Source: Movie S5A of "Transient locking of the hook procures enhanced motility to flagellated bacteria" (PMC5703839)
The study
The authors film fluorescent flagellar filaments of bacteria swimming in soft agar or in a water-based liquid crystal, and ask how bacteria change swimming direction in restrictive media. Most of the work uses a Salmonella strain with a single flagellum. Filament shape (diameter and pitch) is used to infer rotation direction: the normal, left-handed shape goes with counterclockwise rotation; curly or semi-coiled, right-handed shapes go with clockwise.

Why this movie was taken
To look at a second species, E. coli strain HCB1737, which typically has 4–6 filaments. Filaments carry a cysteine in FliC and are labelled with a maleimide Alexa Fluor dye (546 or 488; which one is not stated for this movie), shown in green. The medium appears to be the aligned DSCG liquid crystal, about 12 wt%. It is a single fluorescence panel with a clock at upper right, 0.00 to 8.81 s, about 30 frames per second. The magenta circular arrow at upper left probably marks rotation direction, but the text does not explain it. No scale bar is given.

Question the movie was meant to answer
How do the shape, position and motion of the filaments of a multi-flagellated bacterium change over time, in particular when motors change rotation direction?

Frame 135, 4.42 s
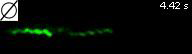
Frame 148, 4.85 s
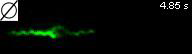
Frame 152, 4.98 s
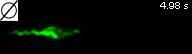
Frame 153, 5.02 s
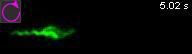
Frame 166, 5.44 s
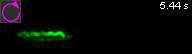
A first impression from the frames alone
Transfer looks like an unrolling hairpin, with the free end moving about twice as fast as the fold. Frames: between about 4.85 and 5.02 s the free end draws in at roughly 11 to 13 helical wavelengths per second. The bulge on the bundle travels the same way at roughly 6 per second and keeps about that pace until 5.28 s (estimated by eye from the contact sheets). Inference: a two-to-one ratio is expected for a filament held at its base and doubled back on itself, where the fold moves at half the speed of the end. This explains the bulge, the rapid retraction and the bulge's disappearance at the far tip with one mechanism, and does not require the filament to shorten by coiling.

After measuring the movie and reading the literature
A flagellum folds back and pulls its tip
When this E. coli moves a trailing flagellum to its other side, the flagellum folds back near its base and the fold travels along it; the paper already shows this folding, and the free tip moves roughly twice as fast as the fold only after the cell's own recoil is allowed for.

A multi-flagellated E. coli swims in an aligned liquid crystal with one dim filament trailing on the right and a bright pair of filaments on the left. Near 4.7 s the base of the dim filament rises into a loop, the free end is drawn in, and a bulge runs left along the bright pair until it vanishes at the far end. The reader proposed a hairpin whose tip moves twice as fast as its fold.

The two-to-one ratio fails as stated. In frames 145-154 the tip moves at 3.66 px/frame and the bulge at 1.35-1.48, a lab-frame ratio of 2.5-2.7 with intervals that exclude 2. It also fails in the lab frame in the two single-flagellum events I could measure (2.4-2.5), so in 3 of 3. The bulge does not keep its pace either; it speeds up later.

Allowing for recoil brings the estimate near two: 2.0-2.35 in S5A, 1.9 in S2A and 2.1-2.2 in S2C. This is not clean. A shorter S5A window gives 2.45-2.59, with two of its three intervals excluding 2. The base is hidden in S5A, and my stand-in, the bundle's right end, moved more than the bundle's left edge. The S2A and S2C base speeds come from slightly later frames.

The fold itself is better supported than the number. In S2A the filament is plainly U-shaped with both arms visible, and the arms sum to 32-36 px against 34 px at the start; a skeleton length of the same filament did drop, to 25-31 px. In S5A the extrapolated tip meets the fold at frame 164 or 167 and the bulge disappears at 164-165. In S5A the summed arms fall short of the original filament, so the claim that nothing shortens is unproved there. S2B and S5C show compatible events I could not measure.

The fold is the paper's own account. Its text describes the base bent on itself and the distal end winding up behind the bend without rotating; Fig. 3 and Fig. 5 show it; Fig. S1 shows this very event. What I did not find in the parts I read is a speed ratio. That ratio is geometry for an unstretchable strand held at its base, and says nothing about whether a locked hook or thrust of the proximal arm drives it; the drive was not tested. The one possibly new point, a fold that moves faster late than early in 3 of 3 measured events, is weakly established. I score it low.

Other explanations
1. Retraction by shortening or semi-coiling without a fold. Against: S2A shows the fold and the S5A filament reappears alongside the bundle. For: the S5A arm sum is short and the S2A skeleton length drops. A partial change of shape on top of the fold is not excluded, and would itself push the ratio above 2. About 0.05 as the main cause.

2. A bending or polymorphic wave along the bundle independent of the trailing filament. Against: it starts at the loop and ends near when the tip should arrive. About 0.03.

3. 'Hydrodynamic' flip as in movie S6. It also folds a filament, so it competes only on the drive. The paper's sequence for this event (stop, then recoil) and the visible stop before retraction favour the motor-driven kind. About 0.05 for the drive; not tested quantitatively.

4. Overlap, saturation or compression. The bulge is partly overlap of strands; window intensity rises from 33k to 49k and returns to 35k. Tip and edge speeds hold across thresholds, but bulge edge and bundle end could be biased by overlap.

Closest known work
PMC5703839 (source, opened): nearest. Same event and fold, qualitative; left as new only the measured speeds and ratio.

PMC5711944 (opened, passages): Pseudomonas putida, wrapped-to-pushing change starts proximally, a loop opens and grows near the hook, then the bundle stretches out in a rapid whip; different species and geometry, no ratio in the passages.

PMC7326100 (opened, passages): E. coli reversal without motor switching, filaments rolling to the other side; same outcome, different trigger.

PMC12820085 (opened, passages): flagellar wrapping and hook stiffness, simulated filaments folding at the cell-proximal end; no fold-to-tip comparison in the passages.

PMC9021275 (not opened; opening of abstract only): model of hook bending and wrapping.

A search for hairpin 2:1 kinematics returned nothing relevant.

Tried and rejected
Fluorescence as a material budget: window intensity not conserved (33k, 49k, 35k). Final filament length by left-edge threshold: picked up the corner icon. Bundle registration by correlation: locks onto a wrong helical period after about frame 154, and correlation is already lower from frame 148. S2A skeleton length: falls from 34 to 25-31 px; merging of the arms at the fold is the likely reason but this was not verified, so it stands as a contrary measurement. Distal-arm cross-correlation for rotation: shifts of -1 to -4 px, mostly below the tip's own speed, inconclusive. Ratio in S5C and S2B: body glow or too few frames. An independent track of the base in S5A, and a base-frame interval for S2A and S2C, were not done and cannot now be run.

